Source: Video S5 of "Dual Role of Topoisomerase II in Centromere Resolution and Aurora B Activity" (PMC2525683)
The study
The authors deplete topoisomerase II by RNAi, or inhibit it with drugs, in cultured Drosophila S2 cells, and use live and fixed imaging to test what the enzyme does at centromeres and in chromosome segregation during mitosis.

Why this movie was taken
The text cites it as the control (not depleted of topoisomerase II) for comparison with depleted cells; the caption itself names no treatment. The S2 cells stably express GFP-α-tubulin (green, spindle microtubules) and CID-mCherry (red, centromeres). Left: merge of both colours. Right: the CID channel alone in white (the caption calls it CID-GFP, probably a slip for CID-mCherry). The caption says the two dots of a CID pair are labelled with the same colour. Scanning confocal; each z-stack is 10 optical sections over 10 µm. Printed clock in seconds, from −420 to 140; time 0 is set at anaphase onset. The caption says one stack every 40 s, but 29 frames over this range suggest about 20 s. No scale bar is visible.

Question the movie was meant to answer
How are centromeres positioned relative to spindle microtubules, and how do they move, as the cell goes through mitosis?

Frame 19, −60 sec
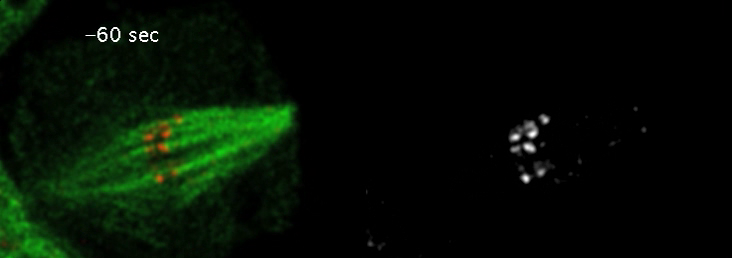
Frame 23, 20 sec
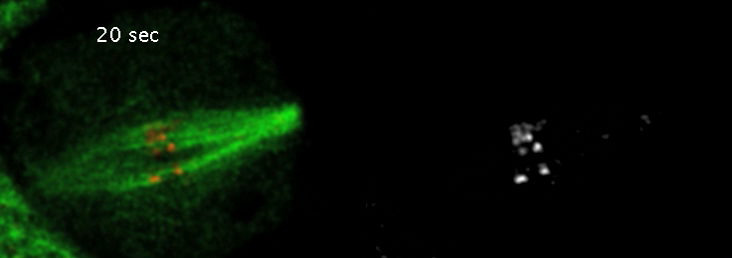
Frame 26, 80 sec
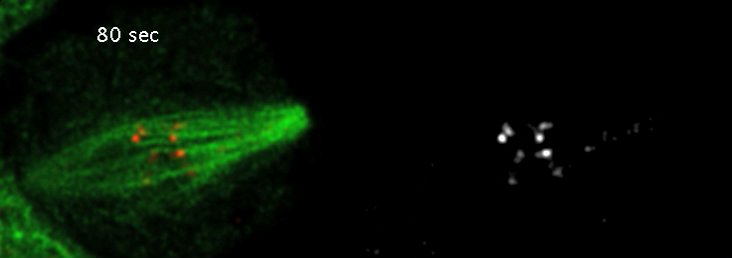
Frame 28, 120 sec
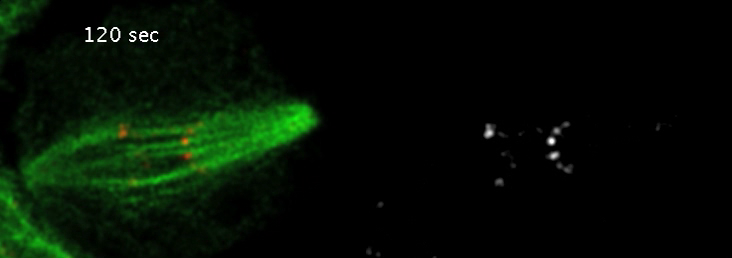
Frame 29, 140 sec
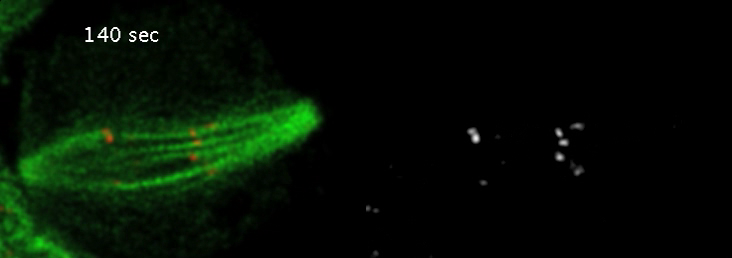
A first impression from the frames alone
Sister separation has a long slow phase, then a late burst at about 100 sec. Read roughly from the frames, the lone pair's spacing rises only modestly per 20 sec interval from 0 to 100 sec. The step then about doubles between 100 and 120 sec and grows again by 140 sec. Animal-cell anaphase A is commonly described as a prompt move at fairly steady speed once cohesin is cut, so a delay of about 100 sec before fast movement deserves a check. Inference: centromeric linkage may release first while arms still joined by catenanes or residual cohesin hold the sisters back, with the burst marking arm release. That is directly relevant to topoisomerase II, because partial loss should lengthen the slow phase before any visible bridge. Alternatively, fibre depolymerisation may simply switch on late, for example as Cdk1 substrates are dephosphorylated.

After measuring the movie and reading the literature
Separating chromosomes speed up through early anaphase
In three of three untreated fly cells measured, the two copies of each chromosome pull apart slowly at first and then faster, but in this movie the change fits gradual speeding up at least as well as a clear switch at 100 seconds, and its cause was not tested.

The cause of the speed-up cannot be tested with these movies, and that limits everything below. When sisters part at anaphase, do they leave at full speed? In 3 of 3 control cells measured they do not; they start slowly and speed up. Here the lone edge pair goes from 21.9 px at time zero to 57.5 px at 100 s and 95.3 px at 140 s, and the whole set behaves alike.

The first reader's details need correcting. The step did not double at 100 to 120 s; the near-doubling is in the last interval, where the movie ends. A smooth exponential ranks above a two-speed curve, though for the whole set the two-speed curve leaves slightly smaller residuals. Without the last frame a constant speed fits to about 2 px. The left pole brightens in that frame, so tilt may enlarge the final step, but the right pole does not jump, which argues against a skipped frame.

The '100 s' is not safe. The clock prints 20 s per frame, the caption says 40 s, Methods say 45 s, and Fig. 3A labels as 40 s a frame printed as 80 s.

In S1 the separation per 30 s rises 10, 15, 22, then 52 px and falls; S7 rises more gently, from 7 to about 15 px, then eases. S7, the one cell with both poles measured, shows early separation mostly matched by the poles moving apart, with centromere-to-pole shortening quickening about two frames later. In S5's right half that distance is flat to 120 s and falls only in the last frame, though the lone pair shortens a little sooner. This is support for late poleward movement, not proof.

The attractive reading is that arms stay linked and then let go. In S1 mid-plane chromatin drops from 0.61 to 0.02 of peak in the interval when the step doubles, but arms must clear the middle at that spacing anyway. In the one measurable topoisomerase II-depleted cell, S6, the jump comes by 60 s on its clock, earlier than a catenane tether predicts. One cell with doubtful timing refutes nothing, but it lowers the odds.

The source paper, in the passages and figures opened (Figs 3 and S3; Figs 2 and 4 were not), does not report this: S3C ends about anaphase onset and 3A stops before the largest step. The nearest paper gives average S2 rates, with poleward motion together with or before elongation; arm tethering is known in yeast. What is left as new is small: acceleration in three cells, cause undecided.

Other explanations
1. Arm tether, released late (reader's reading). Testable here only by chromatin timing in one control (S1) and one depleted cell (S6). For: in S1 mid-plane chromatin is 0.93 of peak at 30 s, 0.88 at 60 s, 0.61 at 90 s, 0.02 at 120 s, and the step goes 22.3 to 51.8 px in the interval when chromatin splits. Against: arms must clear the mid-plane once centromeres are far enough apart, linked or not; and in S6 separation is 24.5, 28.9, 38.0, 78.1 px at 0, 20, 40, 60 s, an earlier jump by the printed clock, where a catenane tether predicts a longer slow phase. S6 is one cell, with the same clock conflict (caption 40 s, clock 20 s) and mis-segregating pairs. About 0.15.
2. Late onset of fibre shortening, independent of arms. For: S7 decomposition, S5 right half. Not separable from rival 1. This is the mechanism favoured, not shown.
3. Tilt into the plane or refocusing enlarging the last S5 step. For: left pole brightens in frames 28-29. Against: S1 and S7 also accelerate. About 0.3 as a contributor to that one step.
4. Uneven or mislabelled intervals. For: conflicting time bases. Against: the right pole moves 2-5 px per frame and does not jump in the last frame. About 0.15 for the last step.
5. Constant speed from a single start: disfavoured in S5 only when the last frame is included; in S1 and S7 the step sizes rise several-fold.

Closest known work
Nearest: PMC3080273 (opened). Drosophila S2 cells; chromosome-to-pole motion averages 0.0098 um/s (n = 10), simultaneous with spindle elongation in 60% of cells and ahead of it in the rest. Same cells and process. It runs against a general rule from S7, since no class with elongation first is described in the passages read. Left as new: only the frame-by-frame acceleration of sister separation in 3 of 3 control cells, and a lag of poleward shortening in one.
PMC2938479 (opened): budding yeast; residual cohesion after onset stretches arms, which then recoil. Same idea as the arm-tether reading, tested directly there and not here.
PMC5451211 (opened): Drosophila embryos; residual catenation in metaphase chromosomes; profiles minutes after onset, no acceleration curve in the passages read.
PMC5372008 (opened): review of anaphase A; passages read do not treat acceleration in S2 cells.
PMC5957430 (opened): kinetochore tracking in fly spermatocytes; passages read concern orientation.

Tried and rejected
The first k-means on S1 split along the plate; redone with a fixed axis. First S7 clustering lost one set after frame 20; redone. First S7 spindle lengths were wrong because of a high threshold; redone, where frames 20-21 still failed and are omitted. S5 left pole could not be measured reliably. S9 and S2 were inspected as stills only; no slow-phase length was taken, so they neither support nor oppose the claim. Numerical matching to Fig. 3A was impossible because figures are not in the sandbox; the match is by eye. An earlier draft said S5 spindle elongation is small beside the separation; this was wrong for the right half, where pole movement accounts for most centromere movement to 120 s. Two searches on kinetochore kinetics gave no direct S2 or human acceleration paper.

